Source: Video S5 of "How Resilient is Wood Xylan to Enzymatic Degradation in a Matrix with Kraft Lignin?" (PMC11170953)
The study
The authors build simplified plant cell wall models, thin films with a cellulose base layer on silicon, covered by spin-coated birchwood xylan, pine kraft lignin or mixtures of the two. They test how an endoxylanase (GH11, from Neocallimastix patriciarum) acts on films with different lignin contents.

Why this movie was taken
It is one of a series covering different xylan/lignin ratios; this one is the xylan/lignin 1:2 film. No cells are present. It is a high-speed atomic force microscopy height recording in sodium phosphate buffer, pH 6, in tapping mode. Colour reports height only, not chemical identity: black is 0 nm, white 60 nm. Axes are in nm; the full field is about 500 x 500 nm. The printed clock runs from 0 to 989 s, about 12 s per frame. Xylanase is added during scanning; the label "+Xylanase" appears in later frames. The scanning tip can itself displace soft material. The black strip in the first frame is not explained.

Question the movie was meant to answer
Does the surface of this film change when xylanase is added, and if so, how and where?

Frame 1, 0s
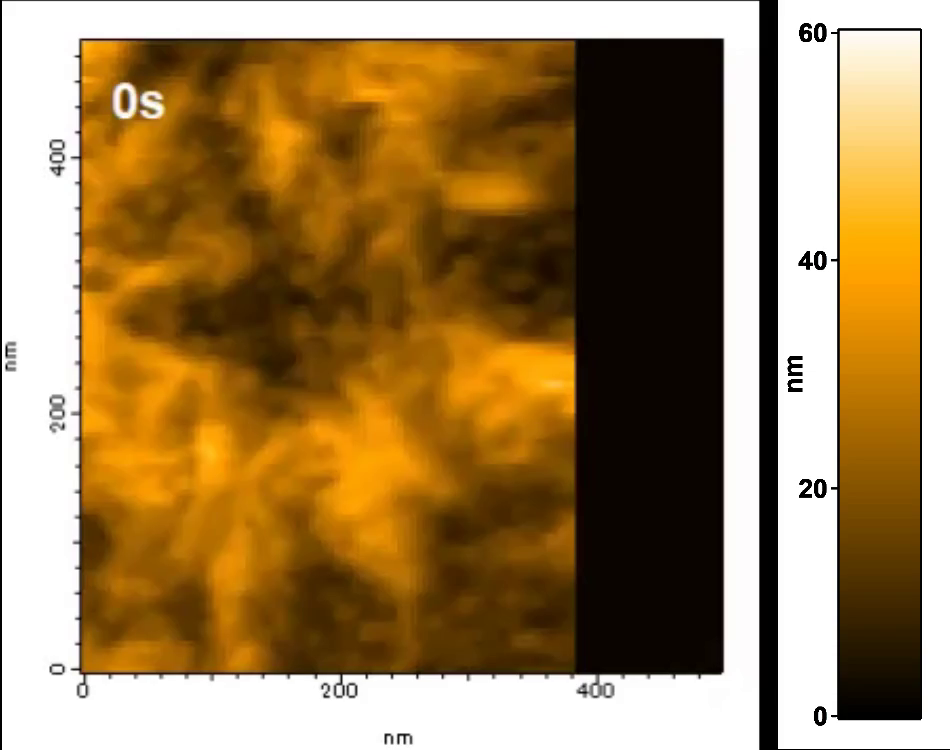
The film is a stripped-down secondary wall: a cellulose base coated with birchwood xylan and twice as much kraft lignin, hydrated in buffer. In wood, xylan lies between cellulose microfibrils and lignin and helps hold them together. GH11 endoxylanases are small enzymes that cut the β-1,4-linked xylose backbone internally, preferring stretches with few side groups, and release soluble fragments. They cannot cut lignin, which may cover the xylan or bind the enzyme unproductively. The experiment therefore asks whether xylanase can reach enough xylan in this lignin-rich mixture to change the surface.

The film is now in its starting state, with no enzyme label shown. Its polymers form a rough, uneven layer, with irregular ridges and mounds about 30-45 nm high on the height scale around hollows at roughly 5-15 nm, whose floors carry small rounded lumps. The lumps could be lignin-rich aggregates or collapsed xylan, but height alone cannot identify them, nor show whether the hollows expose cellulose. One flat-edged raised patch above the right-hand hollow may be soft material dragged by the tip. The blank strip carries no surface information and should not be read as bare substrate. One frame cannot show whether this surface is stable, so the scans before enzyme addition must serve as the baseline.

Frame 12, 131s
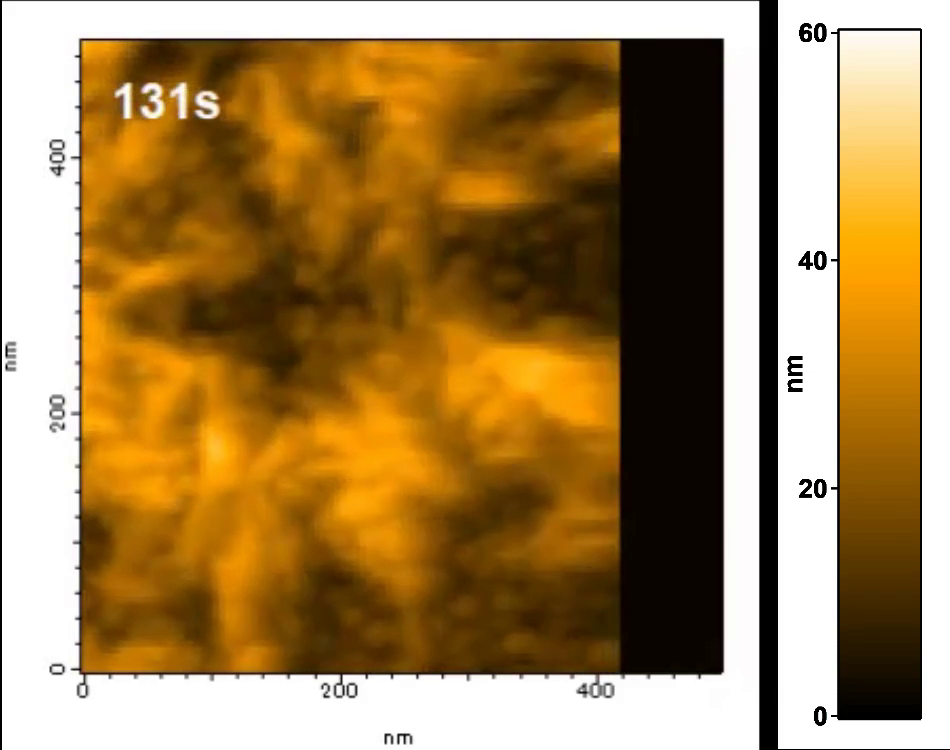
Without enzyme, the hydrated film holds its shape: over about 130 s its ridges, hollows and most of the small lumps on the hollow floors keep their positions and approximate heights. The xylan-lignin layer is therefore not visibly dissolving or peeling off in buffer, probably because kraft lignin is poorly soluble at pH 6 and the polymers hold one another through hydrophobic contacts and hydrogen bonds.

Around 71-83 s the right side seemed to fill in and smear along the scan lines, but the same ridges and hollows were back by 107 s. Real swelling or loss would hardly reverse so exactly, so the tip probably tracked the downslopes poorly. The flat-edged patch stays in place throughout, making loose material dragged by the tip less likely. The blank strip narrows and uncovers more film, probably through drift alignment. Enzyme effects must be larger and more lasting than these fluctuations.

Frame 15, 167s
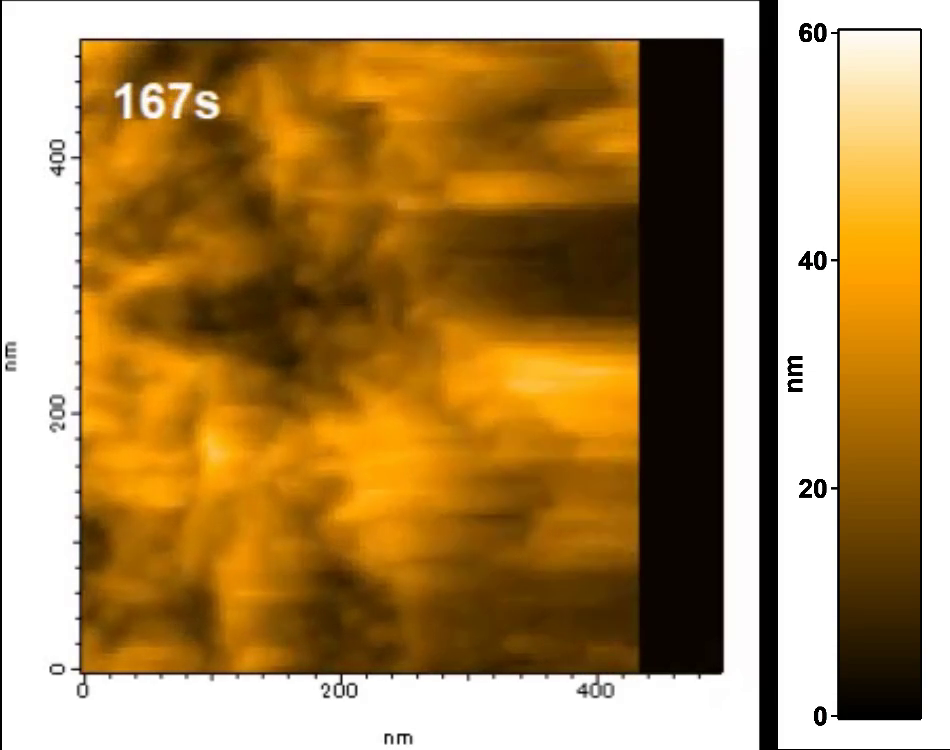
The film is probably still unchanged, and no enzyme label has appeared. On the left half, the ridges, the central hollow and its lumps hold their shapes from 131 to 167 s, so the xylan-lignin network remains cohesive in buffer there.

On the right, the lumps on the hollow floor are distinct until 143 s, fade at 155 s and are gone by 167 s, while the neighbouring ridges spread into straight bands. Dissolving or swelling polymer would not align with the scan lines, and the hollow stays about as deep, so the tip is probably losing contact behind tall ridges, as it seemed to at 71-83 s. The ridge's apparent gain in height and breadth is equally doubtful. Soft, hydrated xylan chains being dragged by the tip remain possible; if so, the lumps should not return intact once tracking recovers. Until then, their disappearance cannot count as xylan loss, and the left half is the safer baseline for judging the enzyme.

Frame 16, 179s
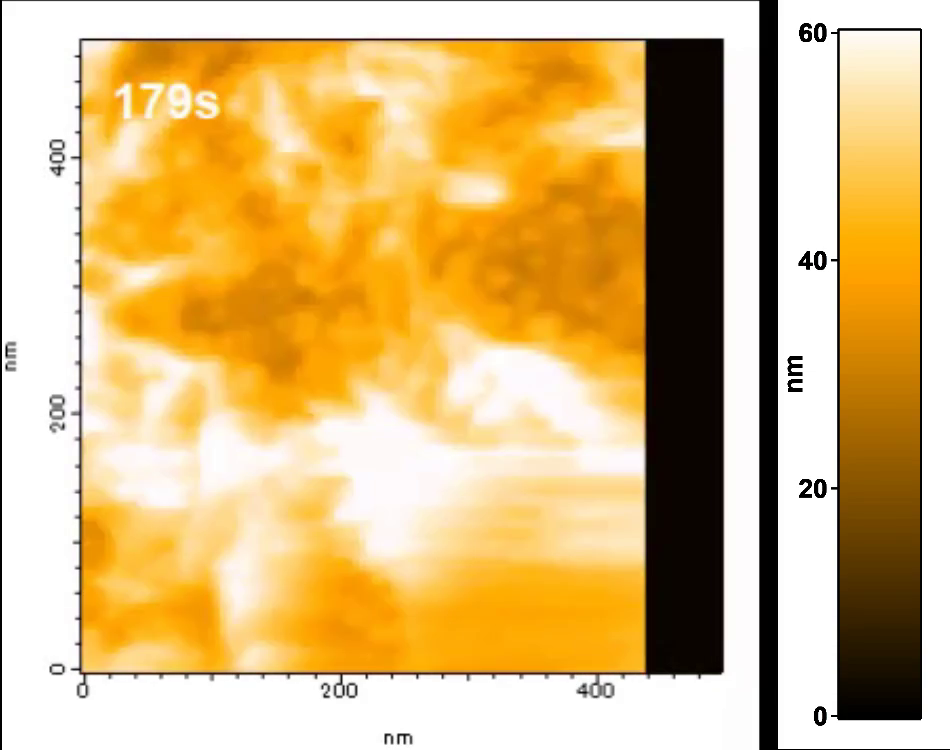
The film has probably not swollen, even though nearly every point now reads about 23 nm higher. Hollow floors that sat near 8-11 nm read about 33 nm, and the tallest ridges run off the top of the scale, yet the left half keeps the same outlines. Hydrating xylan would be expected to swell unevenly, more in xylan-rich patches than in stiff, hydrophobic lignin, and to blur the small lumps. A near-uniform jump within one 12 s scan fits a shifted height zero better, so absolute heights here cannot be compared with earlier scans.

The right-hand hollow again shows its packed, rounded lumps, and the ridge below it has regained its curved edge. Their return supports the earlier reading that the tip lost contact there and argues against xylan being dragged away. Poor tracking now affects the lower right, where relief is smeared along the scan lines. With no enzyme label yet, nothing here can be assigned to xylan cleavage.

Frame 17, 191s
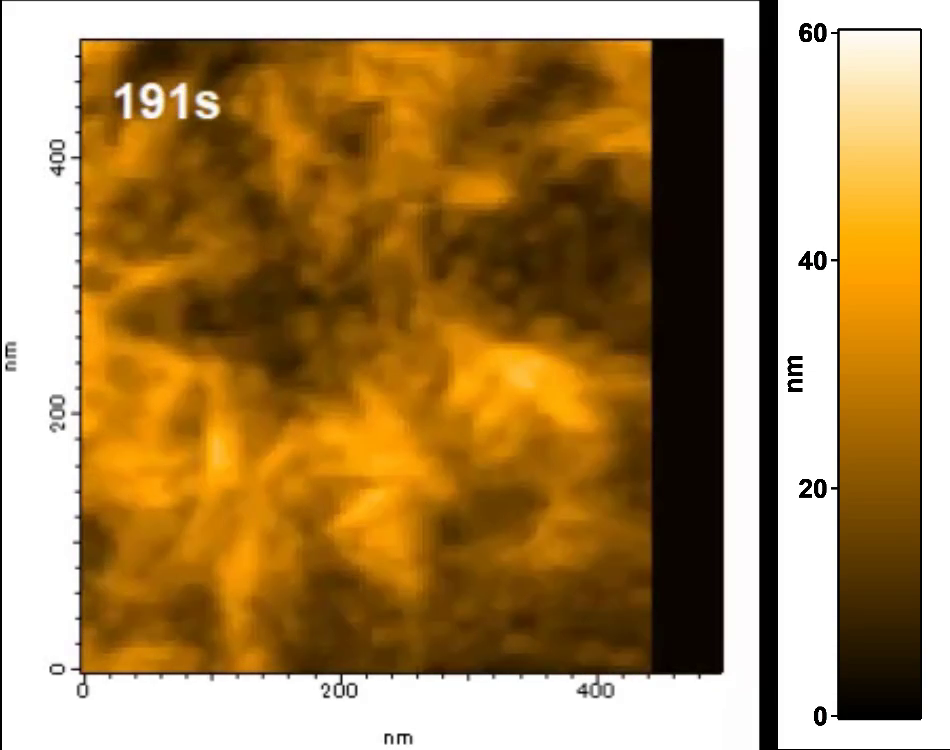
The xylan-lignin film is back near its starting heights, so it has probably neither swollen nor lost polymer. Hollow floors read about 10 nm again and ridges mostly 30-45 nm, while both keep the outlines they had at 179 s. A swollen hydrated network would be unlikely to collapse this evenly within one 12 s scan, which strengthens the case for a shifted height zero.

The drop is also a poor match for xylan cleavage. GH11 enzymes should thin the film unevenly, where xylan is accessible between lignin, and the small lumps survive here. No enzyme label has appeared.

The lower right now shows a hollow beside the central ridge and small lumps below it, so the smear there was lost tip contact rather than spreading polymer. The straight step across the central ridge follows the scan lines and is probably not a crack. This scan is a better pre-enzyme reference than the previous two.

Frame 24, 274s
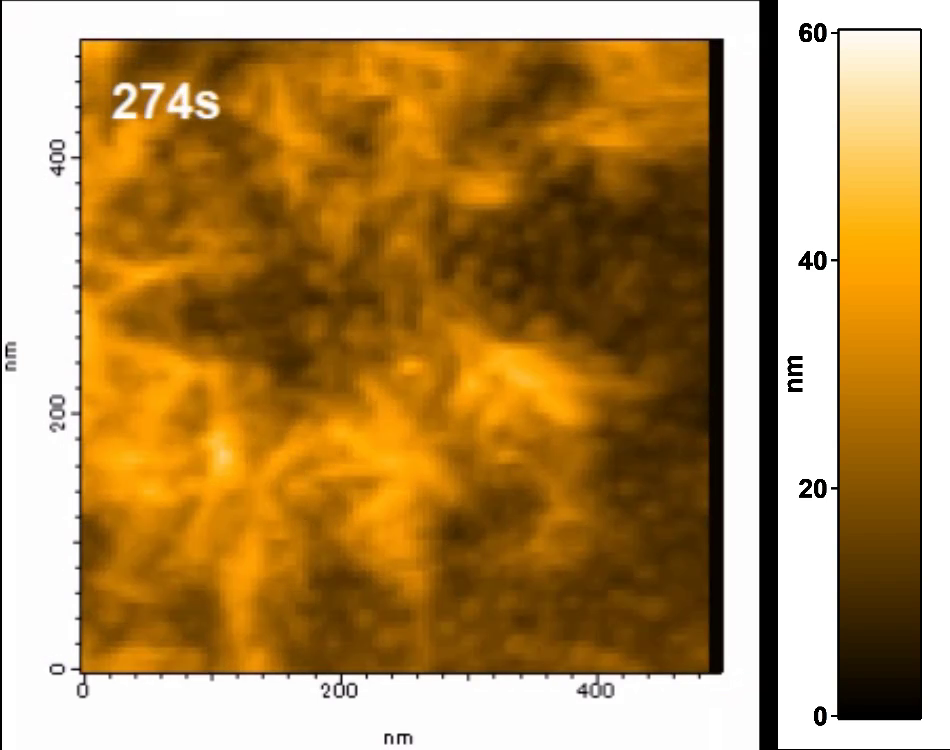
The lignin-rich film still holds together in buffer with no enzyme label: from 191 to 274 s its main ridges and hollows keep their places, and no area is lastingly lowered. The tall ridge bordering the right-hand hollow trailed along the scan lines at 250-262 s but has its curved edge back at 274 s, so its polymer had not spread. The straight step across the central ridge is gone too, supporting the view that it was not a crack.

Rounded lumps roughly 15-20 nm across now stand out on the hollow floors, including the lower right. They were probably there already and are better resolved by improved tip contact, since many match lumps seen earlier. Compact lignin-rich particles would fit their persistence, but collapsed xylan would too.

One small mound between the central hollow and the ridges is newly distinct at 274 s. It could be loosened polymer, settled material or sharper imaging; only its persistence in later scans would make it a real change.

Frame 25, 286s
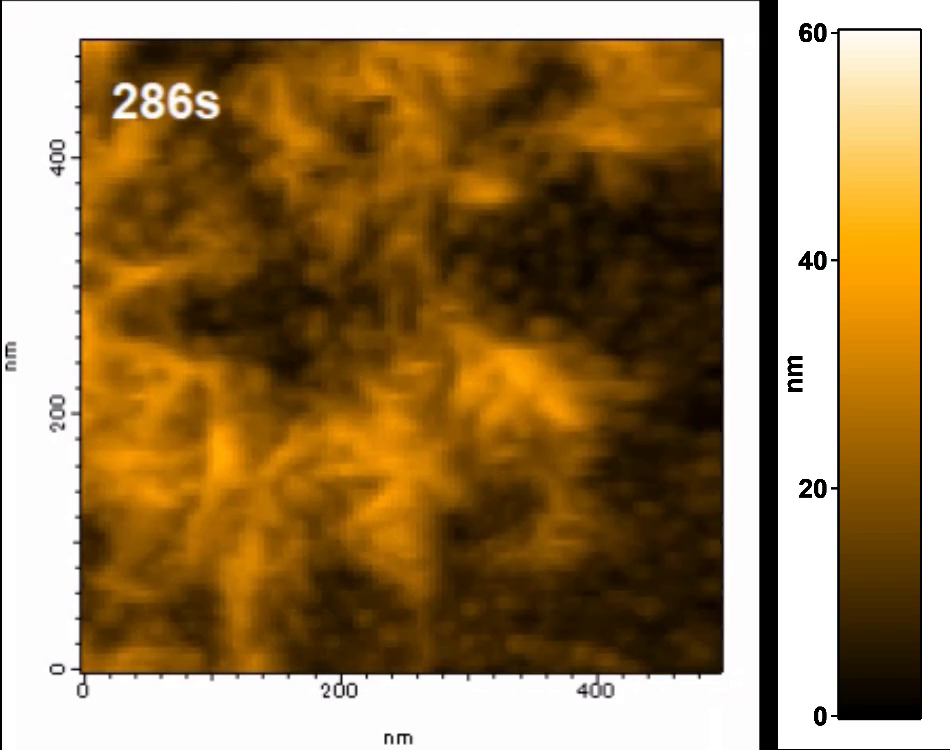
The lignin-rich film has probably lost no material, although the surface reads roughly 6 nm lower than at 274 s. Ridges and hollow floors drop by the same amount within one 12 s scan, so the ridges still stand about 23 nm above the lowest ground, and the rounded lumps remain packed across the floors. Xylan loss should be patchier, because lignin would shield some chains and leave others exposed, so another small shift in the height zero fits better. No enzyme label has appeared.

The small mound that stood out between the central hollow and the ridges at 274 s is fainter and drawn out along the scan lines, but something raised remains at the same spot. It has therefore not clearly been lost: the tip may be tugging at a loosely held polymer clump, or that spot is imaged less sharply in this scan.

The blank strip has closed, and the film beneath it continues as low, lumpy floor beside the right-hand ridge, so the strip was not a gap in the coating.

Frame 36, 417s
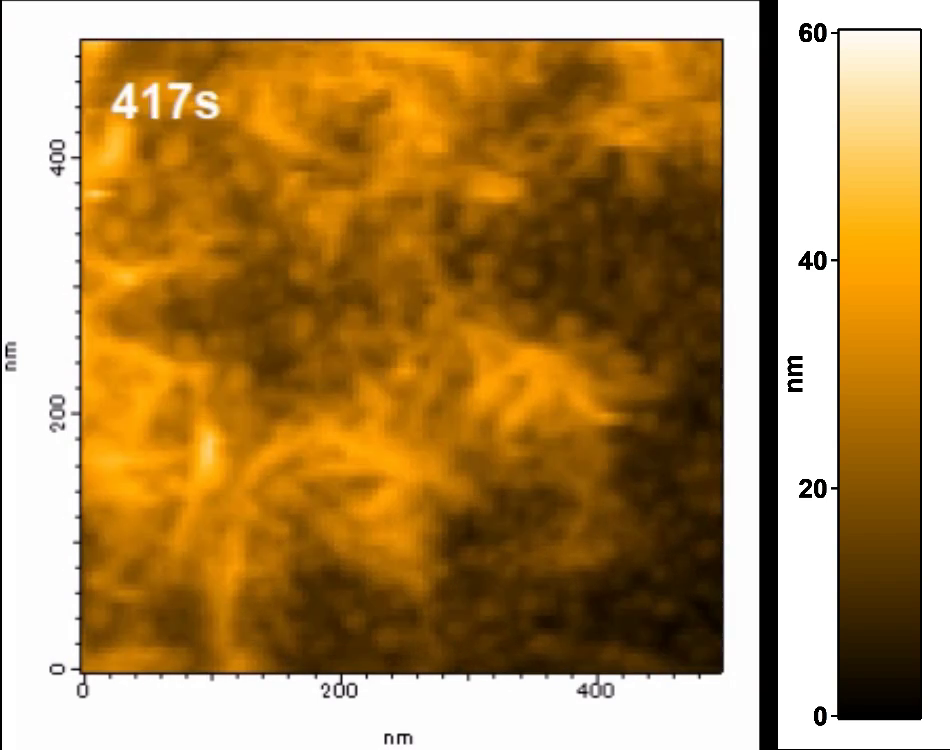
The lignin-rich film stays cohesive in buffer until 405 s, its ridges, hollows and lumps holding their outlines with only brief flecks along the scan lines. The ridges keep standing about 23 nm above the low ground, which extends the stable baseline to well over six minutes. The small mound between the central hollow and the ridges shows again at 357 s, so it is a standing part of the film rather than lost polymer.

At 417 s the picture changes, still with no enzyme label. The left and top read higher, with the central hollow floor rising from about 8 to 18 nm, while the lower right stays low. Unlike the jump at 179 s, this rise is graded across the field, and ridges sit displaced outward along the scan direction, by roughly 5-12 nm on the left and 10-18 nm on the right. A tilted height reference with scan distortion, perhaps from disturbed liquid, would explain most of it.

Local swelling or material settling into the hollow remains possible. Xylan cleavage should remove material, and the lumps remain recognisable, so nothing here indicates digestion. Only a lasting loss of hollow depth would mark real filling.

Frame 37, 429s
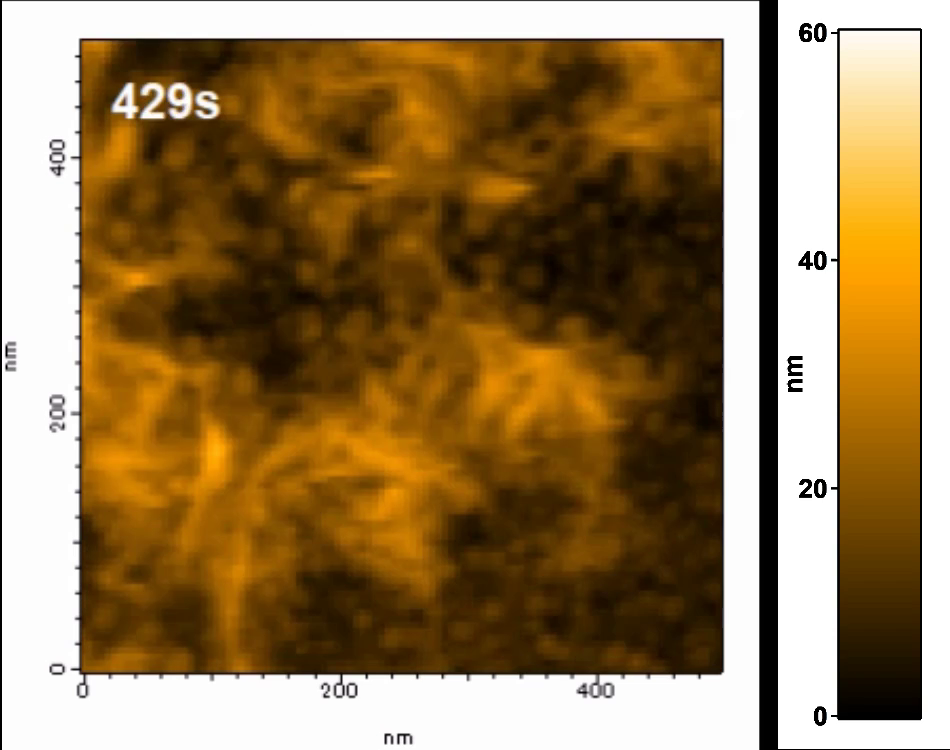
The central hollow of the film has not been filled: within one scan its floor is back near 7-8 nm, with the same rounded lumps. Hydrated xylan that had swollen, or polymer that had settled there, would be unlikely to leave so quickly, so local swelling or deposition now looks improbable. The left and top fall by roughly 10 nm while the lower-right floor barely moves, which supports a temporary tilt of the height reference.

The film has nevertheless not fully returned to its state at 405 s. Its highest fifth now stands about 20 nm above its lowest fifth, compared with 23 nm throughout the preceding two minutes, and fine strands and lumps are sharper. The ridges also remain displaced outward, the right-hand one by roughly 16-20 nm, so that distortion did not reverse. A change in scanning or tip force, perhaps linked to disturbed liquid, could stretch the image and press soft ridges down. Loss of loosely held xylan is also possible.

This lowering cannot be read as xylan cleavage while no enzyme label has appeared. The short raised streak on the upper ridge follows the scan lines, so it is probably brief tip disturbance.

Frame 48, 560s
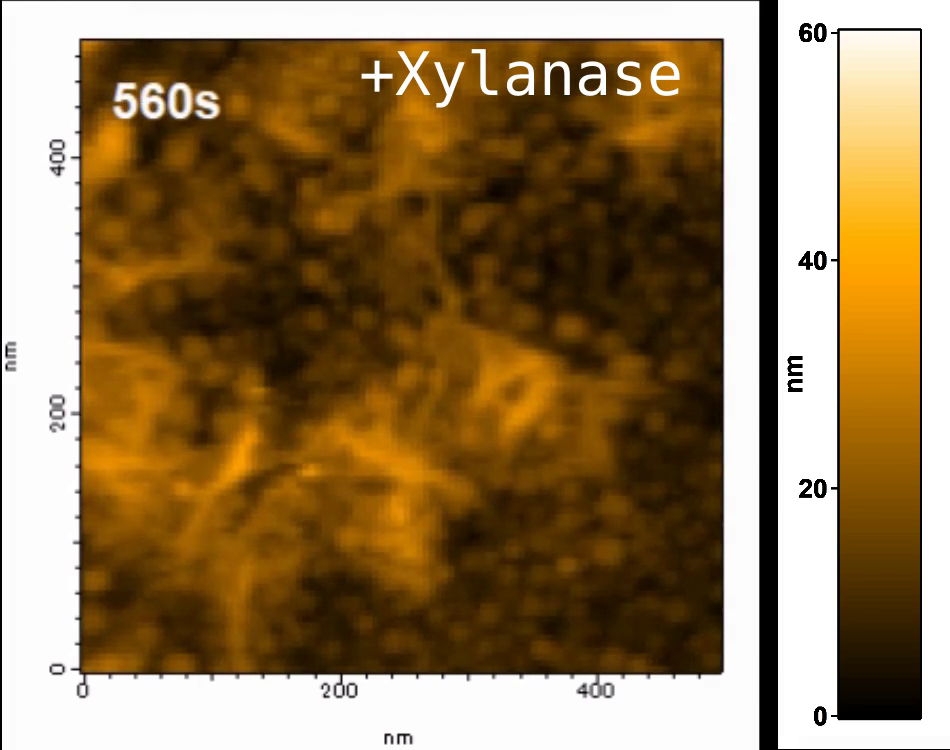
The film now shows its first candidate enzyme response: gradual thinning, then loss and loosening of individual raised structures. The xylanase label is present from 441 s. The highest fifth of the surface stands about 20 nm above the lowest at 441 s, 19 nm at 453 s and 18 nm at 560 s, while the hollow floors stay level. The flat-edged patch beside the right-hand hollow, which had stood since the start, drops from 453 s and is at floor level by 488 s. It is the first clear lasting loss.

Ridges yield later. A groove beside the left arm of the central arched ridge is visible by 476 s and deepens, and much of that arm has sunk at 560 s. The neighbouring upright ridge bends at 536 s and leans toward the arch by 560 s. The right-hand ridge loses height along its flanks, and small slots in its crest widen into a pit.

GH11 probably cuts accessible xylan between lignin domains, weakening the network until strands sag or shift. The tip could be pushing softened material, or even causing the displacement alone. The rounded lumps largely persist and stand out more clearly, which fits lignin-rich particles losing surrounding xylan; in maize walls, lignin gathers into hydrophobic nanodomains that contact xylan (PMC6341099). Better tip contact could also sharpen them.

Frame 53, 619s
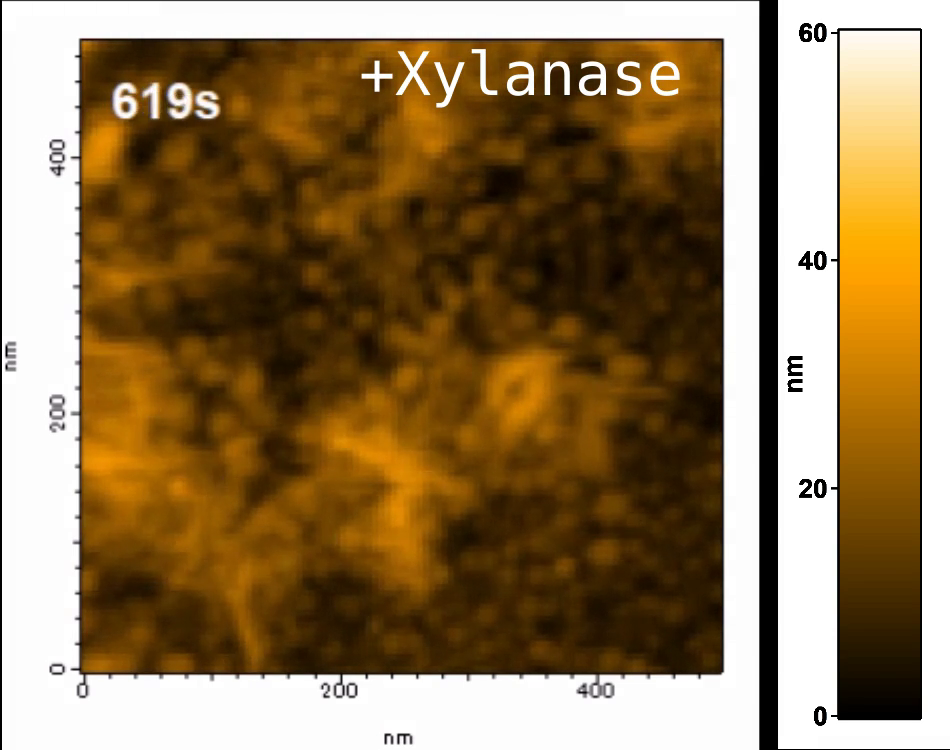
The film is now losing bridging strands piece by piece, which strengthens the case for enzyme-driven weakening. The upright ridge that leaned toward the arch shrinks to a stub at 572 s and is gone by 584 s. The thin strand linking the upper ridge to the right-hand ridge frays at 596 s and disappears by 607 s. The sheet at its base then breaks up, leaving rounded lumps by 619 s. Surrounding floors and lumps keep their heights, so a shifted height zero cannot explain these losses.

GH11 probably cuts exposed xylan until a strand can no longer carry load, which would explain gradual thinning followed by abrupt failure. Streaks along the scan lines at failing sites suggest that the tip helps sweep the weakened pieces away. The same scanning left these ridges standing for minutes before xylanase, though cumulative tip wear is not excluded.

The central crest and the rim of the right-hand pit survive, perhaps because lignin shields their xylan. The uncovered lumps fit lignin-rich particles, but height cannot confirm this.

